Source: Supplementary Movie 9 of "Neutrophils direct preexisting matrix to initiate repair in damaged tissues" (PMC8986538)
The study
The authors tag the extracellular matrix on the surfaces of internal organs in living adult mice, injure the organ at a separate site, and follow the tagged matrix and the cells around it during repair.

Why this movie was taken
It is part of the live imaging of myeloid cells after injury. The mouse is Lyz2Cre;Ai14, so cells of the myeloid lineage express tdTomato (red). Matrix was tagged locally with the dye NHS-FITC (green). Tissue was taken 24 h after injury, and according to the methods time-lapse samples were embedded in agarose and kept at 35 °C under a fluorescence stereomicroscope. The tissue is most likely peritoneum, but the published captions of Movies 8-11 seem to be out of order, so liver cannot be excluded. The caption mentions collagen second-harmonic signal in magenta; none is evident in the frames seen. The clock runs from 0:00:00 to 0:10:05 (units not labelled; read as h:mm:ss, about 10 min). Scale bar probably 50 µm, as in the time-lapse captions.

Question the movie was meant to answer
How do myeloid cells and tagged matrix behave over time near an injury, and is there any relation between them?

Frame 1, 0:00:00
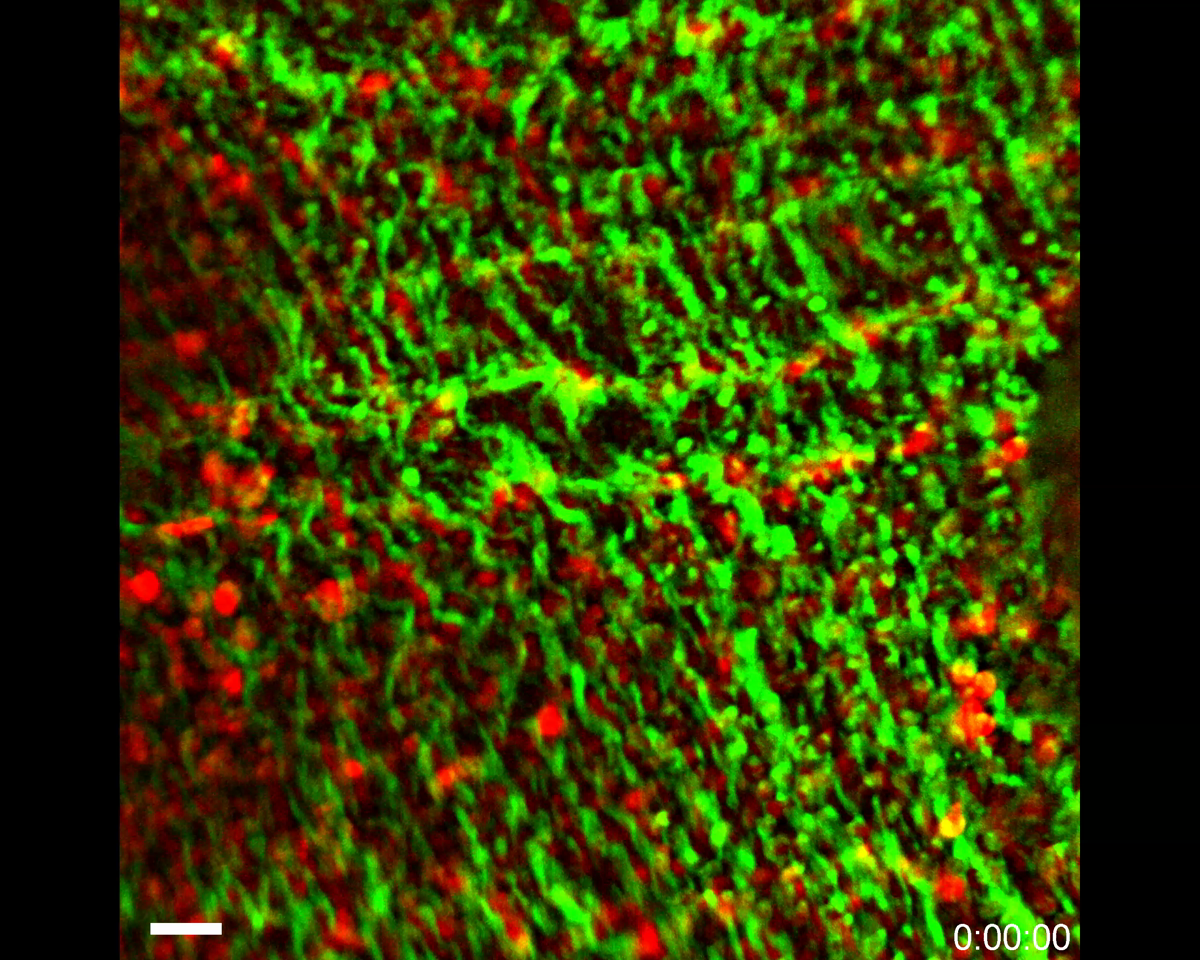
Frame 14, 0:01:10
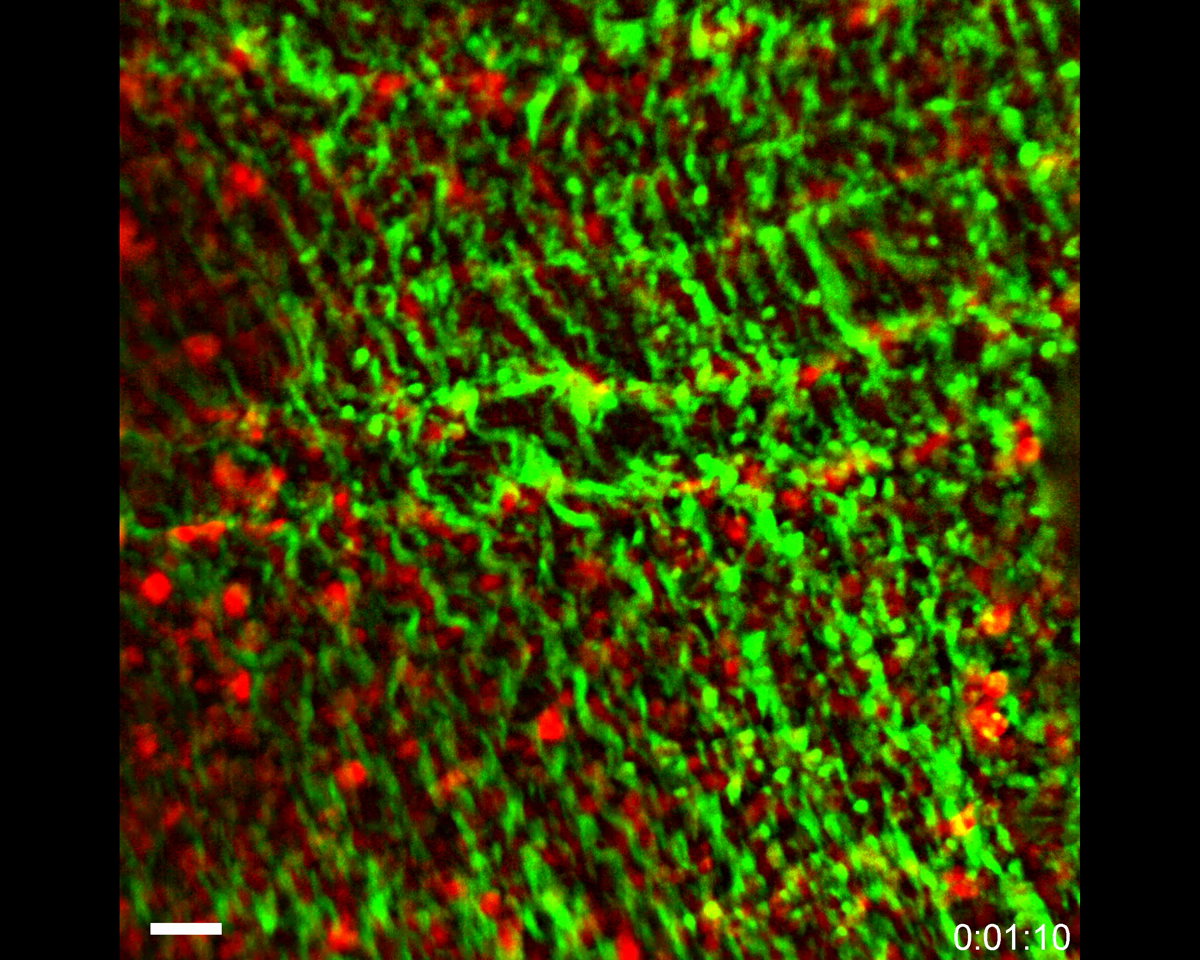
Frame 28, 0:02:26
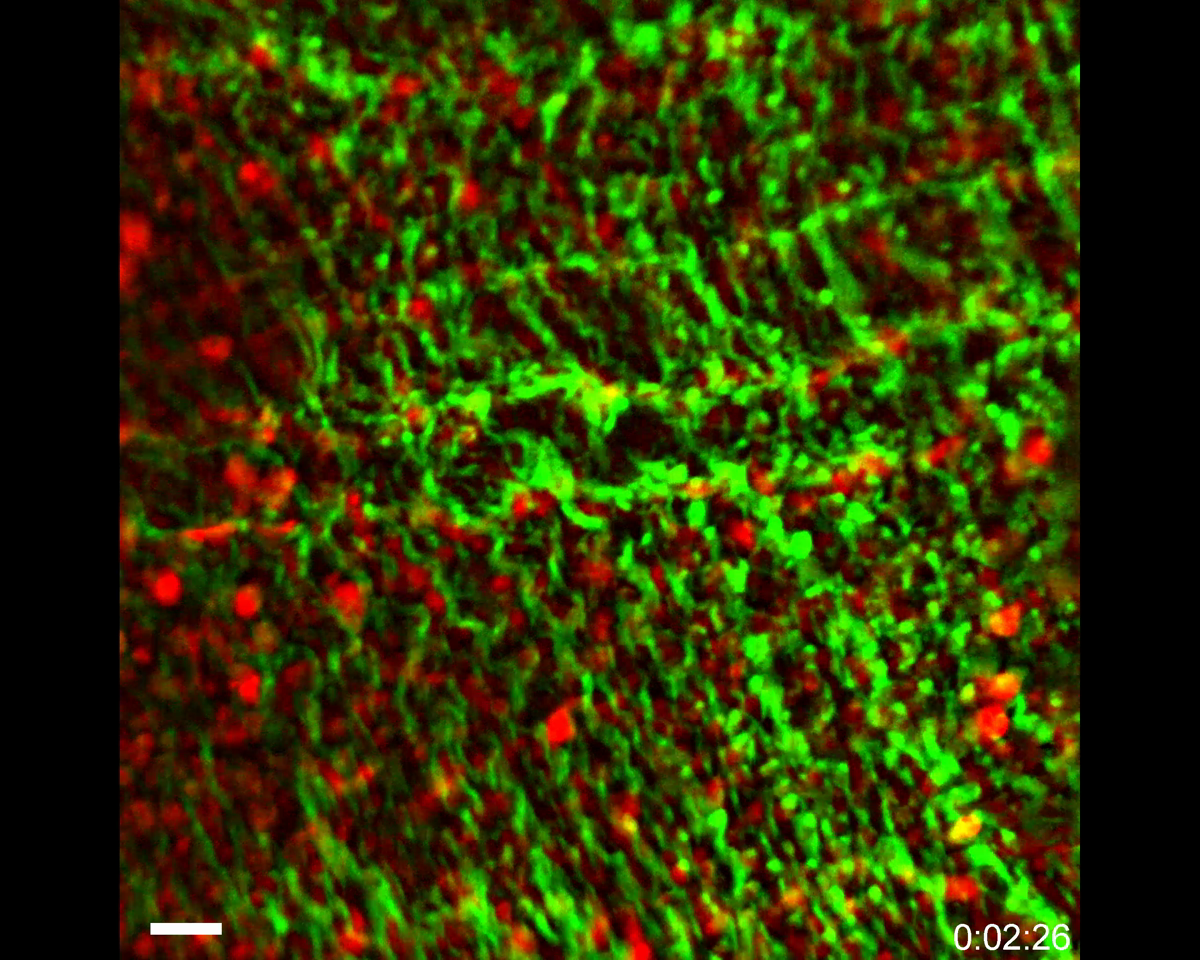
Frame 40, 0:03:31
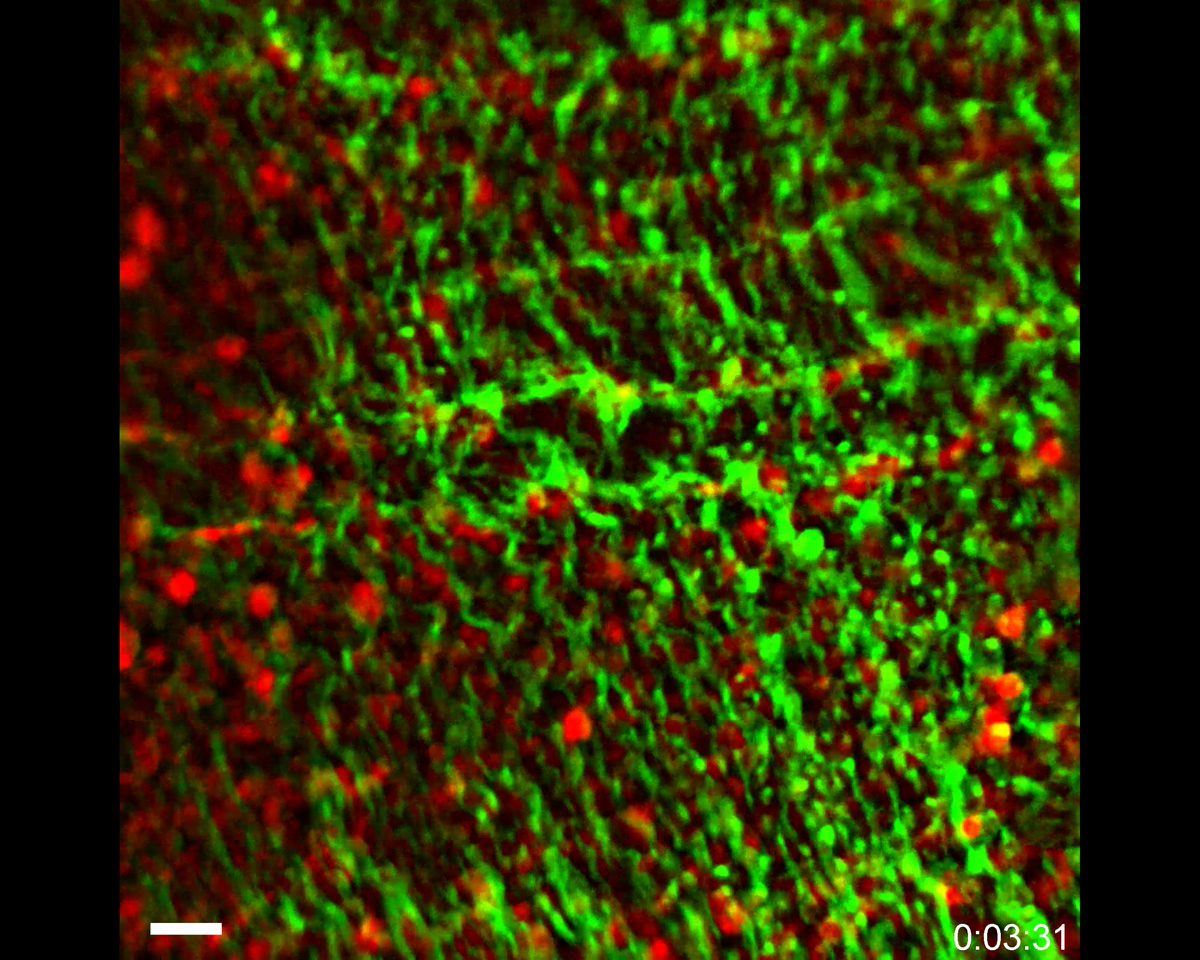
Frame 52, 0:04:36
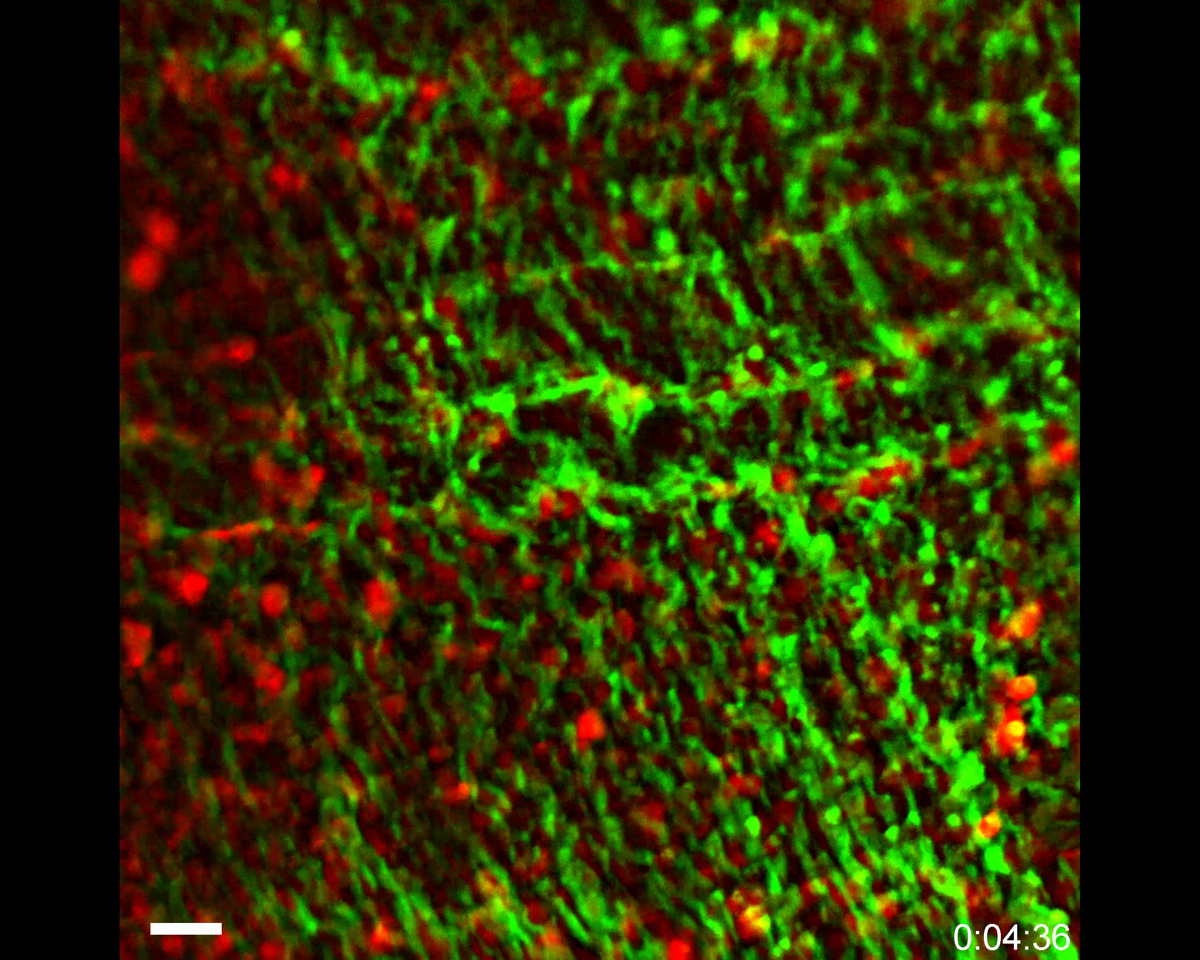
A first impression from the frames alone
Leukocyte-sized FITC bodies with little tdTomato form a mobile tagged fraction in an otherwise anchored matrix. Seen: many rounded, fairly uniform FITC bodies, about 8-11 µm across if the bar is 50 µm, change arrangement within tens of seconds while neighbouring strands keep their branching. A few stay on strands for 10 s to about two minutes. Most show little tdTomato. Known: NHS-FITC binds amines present at tagging, so mobile signal is old material or labelled cells, and Lyz2Cre reporters normally mark most neutrophils. Inference: these may be cells coated with or carrying matrix that are outside the reporter, labelled detached mesothelial cells, or loose fragments in surface fluid. If fragments, part of the tagged matrix is already detached at 24 h. If cells, a population other than reporter-bright myeloid cells may carry it. Bodies could also bob in depth.

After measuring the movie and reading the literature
Moving green bodies, often without detectable myeloid reporter
On an injured mouse peritoneum, cell-sized bodies carrying the green matrix dye move among stationary green strands, and 436 of 626 tracked ones show no detectable red myeloid reporter, but whether they are cells is untested and a liver movie does not repeat the lack of red.

The decisive tests of what these bodies are (nuclei, membranes, Ly6G or CD45, fixed tissue, depth) cannot be run on this movie. The lack of red was not repeated in the one other time-lapse available, where 117 of 149 liver tracks carry detectable red.

What is seen is firm. Twenty-four hours after injury this peritoneal surface is not all one anchored sheet. Once the slide and stretch of the tissue are removed, the branching strands stay in place while compact green bodies come, go and travel between them. About ninety are found in each frame, against practically none in a still image given realistic jitter, blur and noise. They measure about 6-10 µm, persist to the last frame, and are densest at the right and lower right, with fewer near the gap. Of 302 longer tracks, 206 moved more than 7 µm.

In this movie 436 of 626 tracked bodies show no detectable red; 190 do, where chance gives about 31. The group as a whole carries a slight red excess, which static green blobs lack, so many may be dim rather than negative. Searching a wider circle adds little, 81 of 626, but so much red lies nearby that an adjacent carrier could be missed.

What moves them is inference. Persistent paths, weak agreement with neighbours and a slight preference for the strand axis favour crawling leukocytes that contain or wear the dye. Tumbling shapes, fading, a small shared drift and the unreliable clocks favour bodies loose in surface fluid. I give crawling cells about 45%, suspended bodies 30%, and the authors' carried fragments 15%.

The paper uses this movie as the peritoneal example in Fig. 4a and says about 90% of migrating tdTomato cells carried fragments. Fig. 4b pictures a similar compact green body with little red beside a red cell, read as matrix. The paper counts red cells with or without matrix, not green bodies without red. Extended Data Fig. 1 argues against labelled mesothelium; Extended Data Figs. 5, 7 and 8 give fixed sections, blood and bulk signal, none of which identifies the moving bodies. Floating cells on serosal surfaces are known. What remains new is a count from one movie, and it limits what that movie alone can show about who carries the tag.

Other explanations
(1) Suspended tagged bodies (detached or dying cells, erythrocytes, debris) moved by surface fluid, about 30%. For: round-to-narrow changes like tumbling, fading and return, shared drift, fast liver steps. Against: smooth paths lasting minutes and low neighbour agreement. Squared displacement (11.5 µm2 at 10.8 s) is about three times my estimate for free Brownian motion of a 4 µm-radius body (3.4), not corrected for localisation error or the clock, so this is weak evidence. 
(2) Fragments borne by tdTomato cells, the authors' model, about 15%, raised after the added test: red on the body in 190 of 626 peritoneal and 117 of 149 liver tracks. Against in peritoneum: red within 8 µm exceeds control in only 81 of 626, but that control is crowded with red, so the test has little power to exclude adjacent carriers; channel delay and depth could also hide them. 
(3) Labelled detached mesothelial cells, about 7%: such floating cells are known, but Extended Data Fig. 1a reports no PDPN+FITC+ cells and the bodies are small. 
(4) Focus bobbing, drift or flicker as the general cause, about 3%: nulls and lateral paths of tens of µm speak against it, though bobbing adds to the fading.

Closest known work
Nearest: PMC8986538 (opened, keyword passages and figures). Same movie; tagged matrix moved by tdTomato+ cells, and a still of a red-poor green body in Fig. 4b. Left as new: only the count that 436 of 626 tracked mobile green bodies in one peritoneal movie lack detectable red. PMC5895720 (opened, passages): free-floating mesothelial cells in human pleural fluid after lung surgery, with animal precedents; no matrix tag or motion. PMC8674319 and PMC8160448 (abstracts only): cavity macrophages and suspended immune cells in serosal repair. My search for Lyz2-Cre reporter coverage gave nothing direct, so incomplete or dim reporting in neutrophils is recalled, not tested.

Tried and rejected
Checks gave no output and were rerun in lighter form. Jitter, defocus and noise do not create the bodies. Bleed-through was tested with static blobs (peritoneum only; not tested in liver) and time-shifted controls. Strong bulk flow was not supported by neighbour coherence, but weak flow was not excluded. My earlier liver statement of 'about half with red' (contrast to surroundings) is replaced by the controlled 117 of 149; liver tracks were not drift corrected (drift about 10 px). Speed was not used to decide between cell and fluid.

